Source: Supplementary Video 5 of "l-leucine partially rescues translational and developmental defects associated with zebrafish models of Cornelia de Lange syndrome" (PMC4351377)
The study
The authors inject zebrafish embryos at the 1- to 2-cell stage with morpholinos that lower cohesin subunits or the cohesin loader (rad21, smc3 or nipbla/b), as models of Cornelia de Lange syndrome, or with a random control morpholino. Embryos are raised in medium with L-leucine or with inactive D-leucine as the comparison, plus L-glutamine, and their development is compared.

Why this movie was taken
It appears to belong to the set of supplementary videos used to look at the heart and heartbeat of live embryos under a normal brightfield stereoscope. It is a single unlabelled panel, 640 by 480 pixels, 300 frames, with no fluorescent marker; colours are those of transmitted light and the embryo itself. The caption gives no details, so the morpholino, the leucine treatment and the age of this embryo are not known. Frame interval and scale are not given.

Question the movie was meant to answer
What do the heart region and the heartbeat look like in this embryo, and how does the heart move over time?

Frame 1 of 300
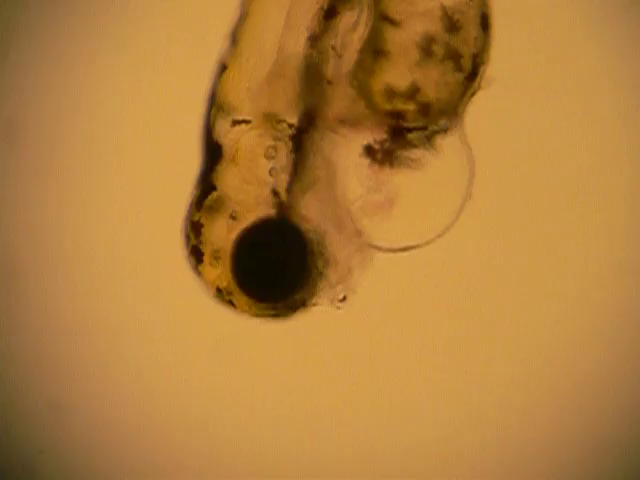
The pericardial cavity of this zebrafish embryo is swollen with fluid, so the heart sits in a large, clear sac bulging between the head and the front of the yolk. In a normal embryo the cavity is a narrow space. Venous blood crosses the yolk, enters the sinus venosus and atrium, then passes into the thicker-walled ventricle and out through the outflow tract to the gill arches. Pacemaker cells at the venous end start each beat (PMC3473062), and looping folds the two chambers side by side.

Here the sac wall is stretched to a thin, rounded outline. Inside it, haemoglobin tints two neighbouring areas, a small one beside the yolk and a broader one nearer the head, which are probably the two heart chambers, though one still frame cannot say which is which. Such oedema usually means that poor pumping or faulty osmotic balance lets fluid collect, and the fluid can in turn stretch the heart. Loss of Nipbl is known to disturb heart looping and heart-tube fusion in zebrafish (PMC3201913), but this embryo's treatment is unknown.

The rest of the body is well differentiated: the eye is densely pigmented, the ear holds two otoliths, and melanophores cover the yolk, suggesting roughly two to four days of age. One frame cannot show a heartbeat; the following frames will test whether this tissue contracts rhythmically and moves blood.

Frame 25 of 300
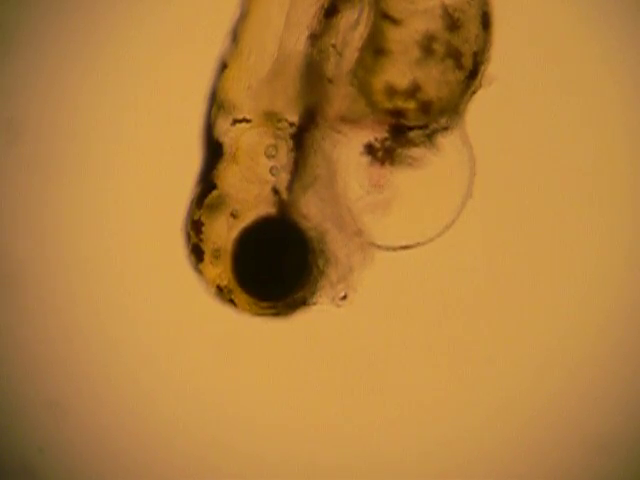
The heart is beating: haemoglobin-rich blood fills the two chambers in turn. Both hold blood in the first frames, then the tint gathers beside the yolk, passes headward at about frame 9, gathers beside the yolk again, passes headward at about frame 20, and is back near the yolk by the current frame. The yolk-side region is probably the atrium and the headward one the ventricle, so each passage is atrial contraction into the ventricle. Two such contractions, about 11 frames apart, imply that excitation still spreads from the venous end and that contraction remains coupled between chambers.

The venous inflow along the front of the yolk pulses too: it darkens and broadens toward the heart as the atrium empties (frames 9 to 11 and 20 to 21) and thins as the atrium refills. Returning blood is probably held up, or partly pushed back, while the atrium contracts, although the contracting atrium may also tug on this tissue.

The two chambers lie roughly in line, which hints at a heart stretched and incompletely looped within the oedema, though a single view cannot prove it. The pericardial sac keeps its size. Forward output and valve leakage remain unresolved, and without a frame interval no heart rate can be given.

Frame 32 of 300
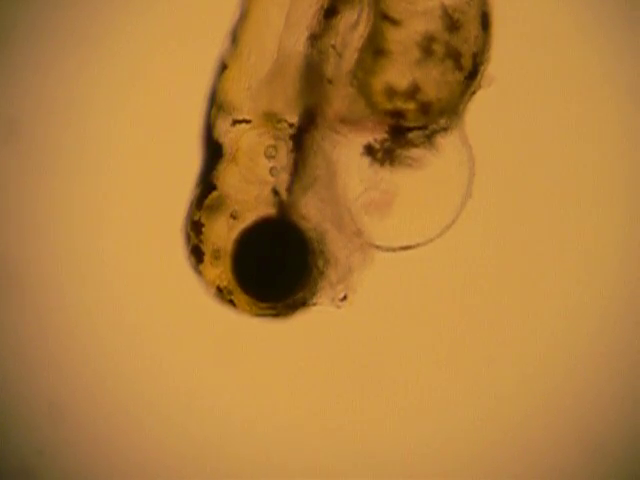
The probable atrium holds its blood through most of this interval, then empties quickly into the probable ventricle. The haemoglobin tint stays beside the yolk from frame 25 through frame 30, while the headward region is pale. By frame 31 the yolk-side spot has faded and the ventricle has taken up the colour, which it keeps at frame 32. This is one transfer, with a long filled phase and a switch mostly completed within about one frame interval.

That asymmetry fits an atrium filling at low venous pressure, then contracting almost together as the action potential spreads through gap junctions between its muscle cells. The ventricle probably relaxes to receive the blood, so the chambers still work in alternation. The venous inflow along the front of the yolk is thin while the atrium is full and darkens and broadens again at frames 30 to 32, as the atrium empties, so the contraction probably stalls or partly reverses venous return for a moment. Ventricular ejection into the outflow tract is not resolved, and backflow into the atrium cannot be excluded. The oedema is unchanged.

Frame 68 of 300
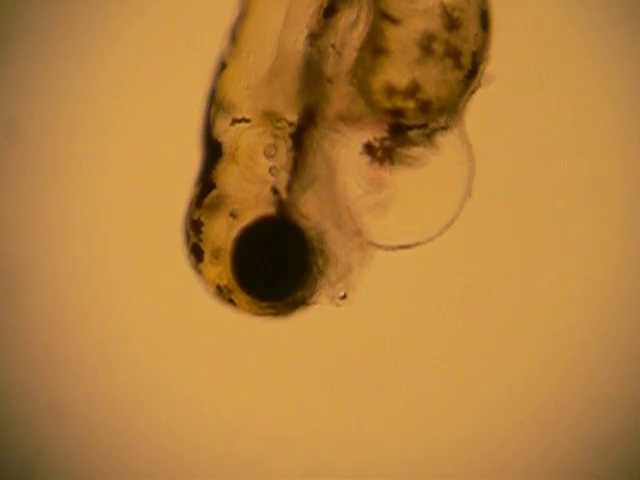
The heart completes three more beats, each a quick atrial emptying into the ventricle, about 11 frames apart. The atrium loses most of its haemoglobin tint at frames 41 to 43, 52 to 54 and 63 to 64, and each time the ventricle takes up the colour. In between the atrium refills within about three to four frames and then stays full, while the ventricle pales. With the emptyings near frames 9, 20 and 30, this makes six in a row at nearly equal spacing, so the pacemaker at the venous end is probably firing regularly.

The chambers do not simply swap all their blood: around frames 44 and 56 both carry tint, because the atrium regains most of its colour before the ventricle has cleared. The venous inflow beside the yolk darkens at each atrial emptying and thins just as the atrium refills. That order favours the veins as the main source of the refill. A smaller leak back through the atrioventricular canal, where valves are still immature at this stage, cannot be excluded. The oedema is unchanged, so its fluid balance is steady on the timescale of these beats.

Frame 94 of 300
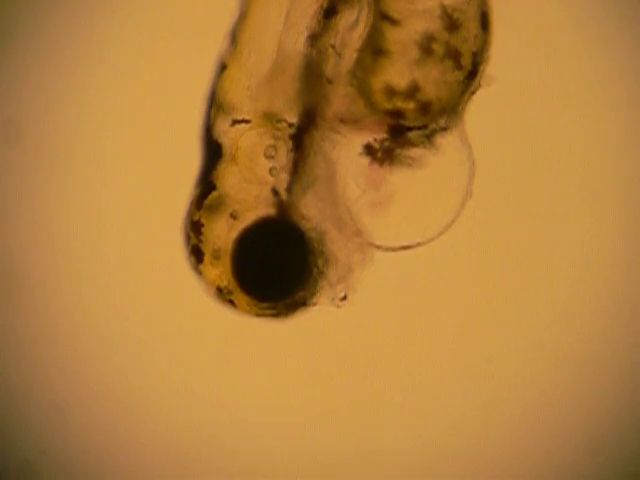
The heart beats twice more and begins a third beat, with the atrium almost emptying each time. Haemoglobin tint is strong in the atrium at frame 72, fades from frame 73 and is nearly gone by frame 74, when the ventricle carries it. The atrium is full again at frame 81, then empties at frame 84, leaving a pale yolk-side spot and a broadly tinted ventricle at frame 85. At frame 94 it is still well coloured, but the ventricle is just starting to tint, so the next transfer has begun. Frame 77 falls in a handover, with an atrium not yet full and a ventricle still partly tinted.

The near-complete clearing shows that atrial muscle shortens strongly. Most refilling takes about three to four frames, so the rest of the long filled phase is mainly a hold with slow topping-up. The venous inflow darkens while the atrium is empty and thins by frames 76 and 87, as the atrium refills and before the ventricle has paled, so venous blood is probably the main supply, with ventricular backflow at most a smaller share. Ventricular ejection remains unresolved, and the oedema is unchanged.

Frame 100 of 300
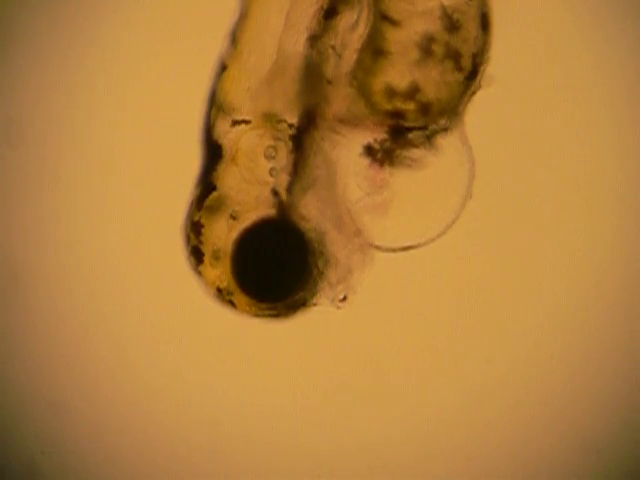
The heart completes one chamber-to-chamber cycle here, shown closely enough to order its phases. The atrium, still blood-filled at frame 94, loses most of its haemoglobin tint by frame 95 as the ventricle colours. The ventricle holds that blood through frame 97. By frame 98 both chambers are tinted, and by frame 100 the atrium is strongly coloured again while the ventricle has paled.

Atrial emptying is therefore the fast step, and the return of blood to the atrium is slower, over about three frames. Much of that return is done by frame 98, when the ventricle has hardly lost any tint. Meanwhile the venous inflow beside the yolk, dark and broad at frames 94 to 96, thins at frames 97 to 98. The veins are therefore the likelier main source of the refill, and the overlap at frame 98 looks like a normal part of the cycle, though a small leak from the ventricle cannot be ruled out. The ventricle's tinted outline shrinks a little as it pales, so it is probably contracting, but no blood is seen entering the outflow tract. The oedema is unchanged.

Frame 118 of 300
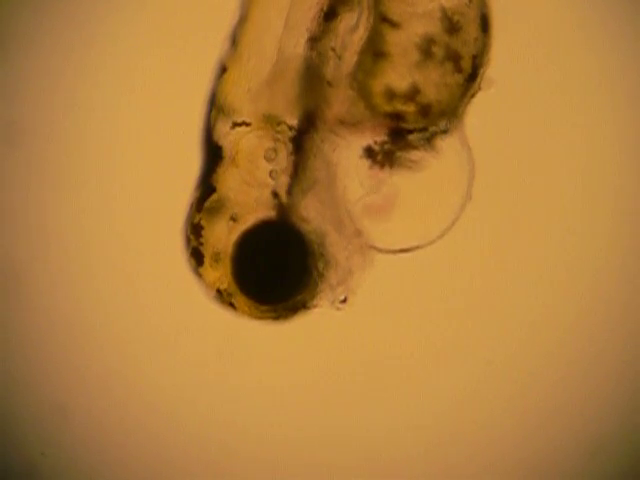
The heart completes two more atrium-to-ventricle transfers, and their spacing gives the first hint of a steady rhythm. The atrium is blood-filled through frame 103 but pale by frame 106, when the ventricle carries the haemoglobin tint. Both chambers are coloured at frame 109. The atrium is full again by frame 112, with the ventricle paler, and by frame 118 the blood has moved into the ventricle once more.

With the transfer at frame 95, this gives one beat about every 10 to 12 frames, with no dropped beat evident. Pacemaker cells at the venous end are probably firing regularly, and each atrial beat seen here is followed by ventricular filling and then paling, as expected if conduction is one-to-one. If the movie runs at an ordinary 25 to 30 frames per second, the rate would be roughly 2 to 3 beats per second, common for embryos of this age, so slow beating need not explain the oedema. Stroke volume and valve leakage remain open.

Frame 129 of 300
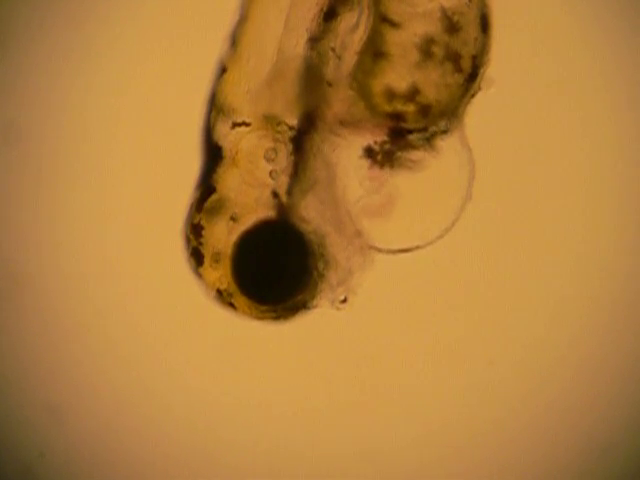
The heart completes one more beat, which arrives when the earlier rhythm predicts. The ventricle, full of haemoglobin-tinted blood at frame 118, still holds some at frame 120, by which time the atrium has regained most of its colour. The atrium is then strongly tinted from frame 123 to 125 while the ventricle pales. By frame 127 the atrium has emptied and the ventricle has coloured, and by frame 129 tint is returning to the atrium.

The atrial emptyings near frames 84, 94, 105, 116 and 126 are 10 to 11 frames apart, tightening my earlier estimate of 10 to 12. Such even spacing suggests regular pacemaker firing and intact atrioventricular conduction. Early atrial tint again overlaps ventricular filling, so it is a repeatable part of the cycle. The venous inflow beside the yolk thins as this tint returns and the ventricle is still full, which favours venous inflow into the relaxing atrium over leakage back through the canal. The oedema persists unchanged despite this steady rhythm.

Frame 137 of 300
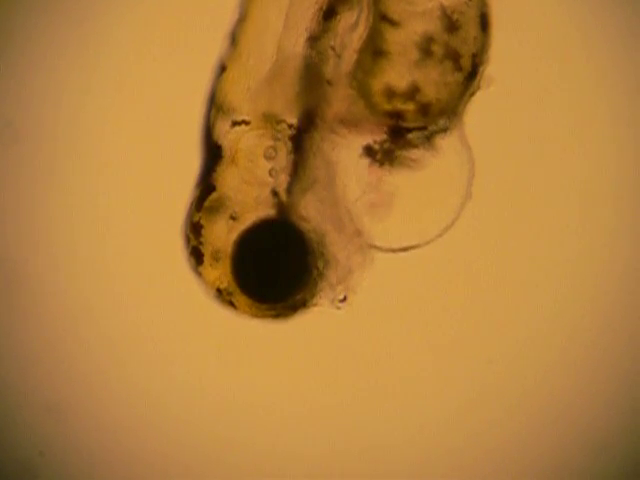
The heart completes another beat, with the ventricle clearing while the atrium stays full and the next atrial emptying beginning on time. The ventricle still holds a broad haemoglobin tint at frame 130 but is smaller and paler by frames 132 to 133, probably because its muscle is contracting. The atrium has already regained most of its colour by frame 130, deepens further over the next frames, and stays full through frame 136. At frame 137 its tint has weakened while the ventricle colours again, so the transfer is caught part-way. That is about 11 frames after the last emptying, as the earlier rhythm predicts.

The order bears on what refills the atrium. Ventricular contraction could help by sending blood back or by drawing the atrium open, but most of the refill comes before the ventricle clears, so neither is likely to be the main cause. Atrial relaxation with venous inflow fits better, since the inflow beside the yolk thins at frames 129 to 130 and darkens again at frame 137. Blood is still not seen entering the outflow tract, and the oedema is unchanged.

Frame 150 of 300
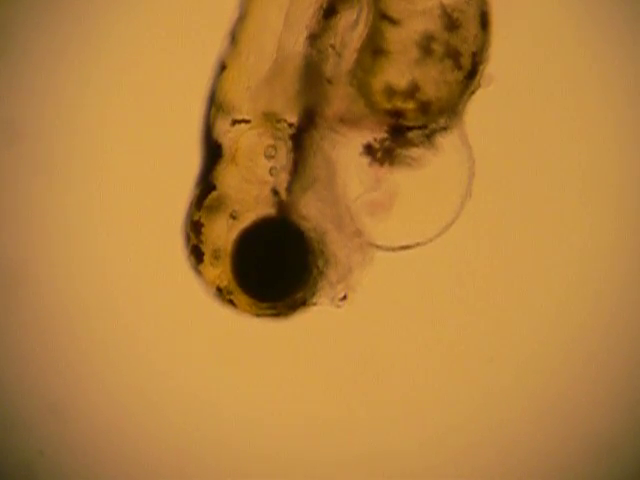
The heart completes one more full cycle, and its rhythm holds. The ventricle, colouring at frame 137, carries a broad haemoglobin tint at frame 139 while the atrium is only starting to refill. By frame 141 blood is back in the atrium as the ventricle begins to fade. The atrium stays strongly coloured through frame 146, then weakens by frame 148 as the ventricle fills, and at frame 150 the ventricle is full again.

The seven atrial emptyings from about frame 84 to 148 average 10 to 11 frames apart with no dropped beat, which supports regular pacemaking and one-to-one conduction.

A thin line runs from the head-side wall of the sac to the yolk-facing side of the ventricle, near its junction with the atrium, and tilts as the chambers fill and empty. It could be the outflow tract, drawn out by the oedema, or just a chamber edge or membrane. No tint is seen passing along it, so forward ejection remains unproven: regular beating shows good timing, not effective output. The oedema is unchanged.

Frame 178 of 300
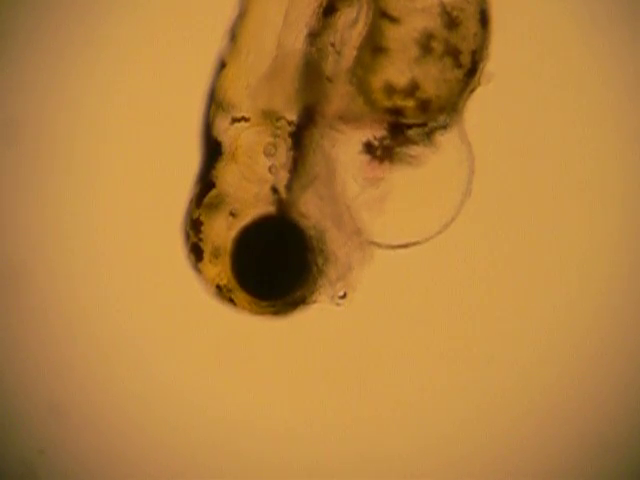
The heart keeps its rhythm through two more cycles. Extending the earlier 10-to-11-frame beat from the emptying near frame 148 predicts further emptyings near 158 and 169, and both arrive on time. The atrium is pale at frame 159 while the ventricle holds the blood, and at frame 169 the ventricle is coloured with only weak tint left in the atrium. In between, the atrium is refilled at frames 155 and 164. It colours again at frame 173, while the ventricle still holds some blood, and is full at frame 178 with the ventricle paler, just before the next expected beat. No extra or dropped beat falls between these moments, and the venous inflow darkens once with each atrial emptying.

Pacemaking and conduction therefore probably remain regular, with no sign of the heart tiring. Zebrafish embryos are known to survive at these stages without a working circulation (PMC5944013), so heart muscle can keep working even if output is poor. Output itself is still unresolved, and the oedema is unchanged.

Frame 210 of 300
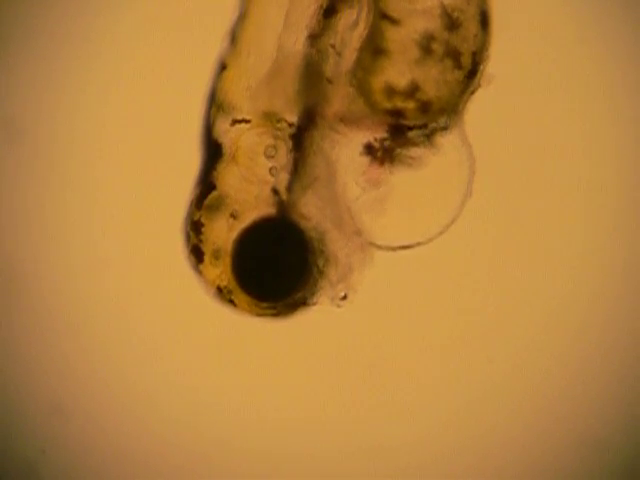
The heart keeps its rhythm through three more cycles, and each one brings it back to nearly the same state. Just before the atrial emptyings, at frames 178, 189, 199 and 210, the atrium is strongly tinted with haemoglobin and the ventricle is pale. The atrium then empties near frames 179, 190 and 201, each time within about two frames and 10 to 11 frames after the last. At frames 183, 194 and 205, about four frames later, the atrium has largely refilled while the ventricle still carries a broad tint.

The similar filled state before each beat suggests that the atrium receives a fairly steady volume each time. At that stage of the cycle the atrium is a little more strongly coloured at frame 183 than at 194, although 194 is slightly further into its beat, so timing does not explain the difference. Small beat-to-beat variation in filling may, but it is near the limit of what the picture quality allows. No blood is resolved entering the outflow tract, and the oedema is unchanged, so steady cycling still does not prove effective output.

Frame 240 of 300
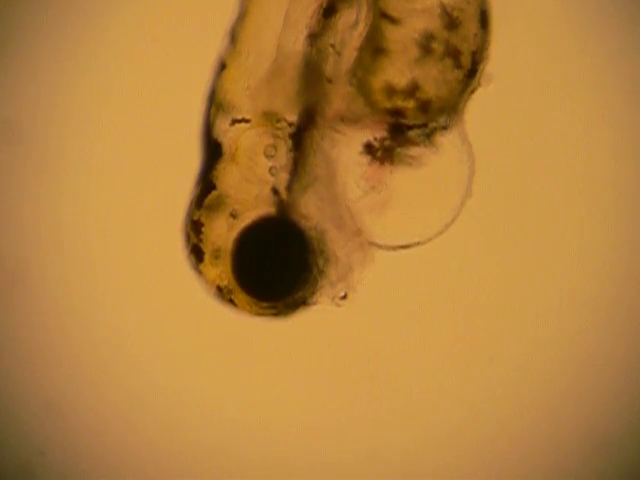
The heart continues through three more beats, and the gradual shift in what frames 10 apart catch points to a cycle slightly longer than 10 frames. Haemoglobin tint is concentrated in the atrium at frames 210, 220, 230 and 240. At frames 215, 225 and 235 the ventricle is coloured, while the atrial tint goes from clear, to weak, to weaker still. Moments 10 frames apart are thus catching progressively earlier points in the cycle, closer to the moment the atrium has just emptied.

The emptyings themselves fall near frames 211, 222 and 233, so the 10-to-11-frame rhythm holds. That makes a steady pacemaker with one-to-one conduction more likely than a weakening inflow: the atrium still refills fully after each paling, and the venous inflow still darkens once per beat. Ejection into the outflow tract is still not resolved, and the oedema is unchanged.

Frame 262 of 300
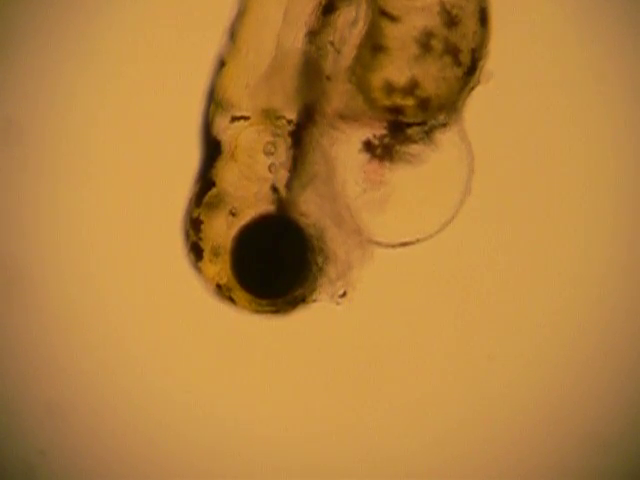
The heart completes two more atrium-to-ventricle cycles, and the second closely repeats the first. The atrium is blood-filled with the ventricle pale at frames 240, 251 and 262. By frames 244 and 255 the atrium has cleared and the ventricle carries a broad haemoglobin tint, and at frames 247 and 258 both hold blood.

Moments 11 frames apart therefore catch nearly the same phase. The atrium empties near frames 243 and 254, so the cycle is a little under 11 frames, and the earlier drift put it above 10. The pacemaker has thus probably held its rate, with conduction still one-to-one.

The repeated overlap as the atrium refills strengthens the case that it belongs to each beat. The venous inflow beside the yolk is dark at frames 243 to 245 and 254 to 256 and thins as the atrium refills, so venous blood probably supplies most of the refill, though a small backflow from the ventricle cannot be excluded. Blood entering the outflow tract is still not resolved, and the oedema is unchanged.

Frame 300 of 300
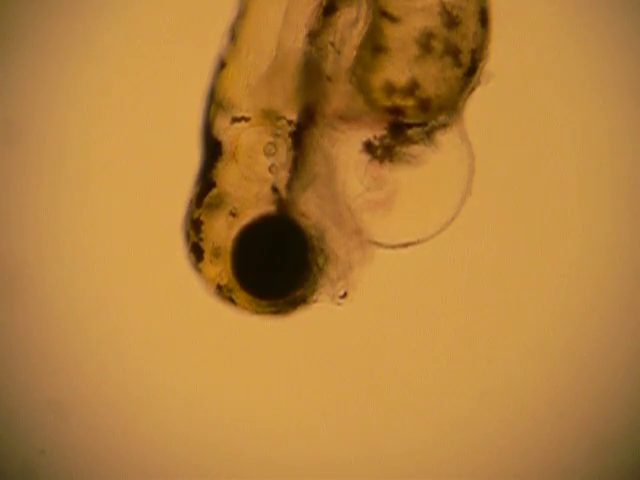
The heart keeps beating to the end of the movie, and the 10-to-11-frame cycle still predicts its phase. The last atrial emptyings fall near frames 264, 275, 286 and 296, as the rhythm predicts. The atrium is losing its haemoglobin tint at frame 275 as the ventricle colours, and is clear at frame 287 with the blood in the ventricle. At frames 268 and 300 both chambers hold blood as the atrium refills. The atrium is well coloured at frame 281, with some ventricular tint left, and full at frame 294 with the ventricle pale.

Over the whole movie the atrium empties 28 times, 10.7 frames apart on average and never outside about 10 to 11 frames, with one ventricular filling each time. Pacemaking and atrioventricular conduction thus probably stay steady throughout, and failure of rhythm is an unlikely cause of the oedema, which has not changed measurably. Weak ventricular ejection, valve leakage, abnormal looping or faulty fluid balance remain possible. Outflow is never clearly resolved, and with the treatment unknown, the defect cannot be attributed to cohesin loss.

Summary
This zebrafish embryo's heart beats steadily inside a pericardial sac swollen with fluid from frame 1 to 300. Venous blood reaches the probable atrium beside the yolk, which contracts and fills the probable ventricle nearer the head. Haemoglobin tint moving between the two shows each transfer. At frame 94 the atrium is filled; the transfer follows at frame 95, mostly within about one frame. Most tint returns to the atrium over about three to four frames, largely before the ventricle pales, as at frame 129. The venous inflow along the front of the yolk pulses as well: it darkens and broadens as the atrium empties and thins as the atrium refills, on every beat.

The atrium empties 28 times, 10.7 frames apart on average (range about 10 to 11), with one ventricular filling each time and no dropped or extra beat. Pacemaker cells at the venous end therefore probably fire regularly, with excitation passing one-to-one to the ventricle. The oedema neither grows nor shrinks measurably, so any net fluid gain or loss is slow compared with a beat. Blood entering the outflow tract is never clearly resolved, so regular rhythm does not establish effective circulation.

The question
The movie answers this partly. The heart region is clearly abnormal: the pericardial cavity is a distended, clear sac (frames 1 to 300), and the two blood-filled chambers lie roughly in line, suggesting incomplete looping. The heartbeat is present and regular: frames 94 to 100 show one cycle closely, and frames 103 to 300 repeat it. The ventricle's tinted outline also shrinks as it pales, which suggests that it contracts.

The movie does not give a heart rate, because the frame interval is unknown, nor show valve function or clear ejection. In a companion movie an embryo without oedema beats about every 11.7 frames, so this heart is not slower if both were filmed at the same rate. In other companion movies, oedematous embryos have thin, string-like hearts in which no clear beat could be measured. As the treatments are unknown, none of this can say whether cohesin loss or leucine affected this heart.

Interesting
First, atrial refilling overlaps ventricular filling and early paling on repeated beats (frames 98, 109, 247 and 258). About 70% of the atrial tint is back before the ventricle has lost a quarter of its own swing, and the venous inflow thins at that moment. I am fairly confident that the veins supply most of the refill; some leakage through an immature atrioventricular canal remains possible. The swelling of the inflow during atrial contraction could be reflux, held-up venous return or tissue tugged by the atrium. High-speed imaging of labelled red cells and endocardium would show flow direction.

Second, rhythm stays regular despite severe oedema, suggesting that pacemaking and conduction are spared while pumping, looping or fluid balance fails. I am confident of the rhythm, much less of the cause. Calcium or voltage imaging could test conduction; measured stroke volume and tail blood flow could test output, and raising embryos in isotonic medium could test osmotic balance.

Third, a thin line joins the head-side sac wall to the ventricle near its junction with the atrium and tilts with each beat (noted at frame 150). It might be a stretched outflow tract or merely a chamber edge or membrane; confidence is low. When all beats are averaged, the head-side tissue just beyond the ventricle darkens by about 1% as and after the ventricle pales. This could be a small ejected pulse of blood or only tissue pulled by the heart. Myocardial and endothelial reporters, imaged in three dimensions alongside control siblings, would identify the line and test ejection and looping.

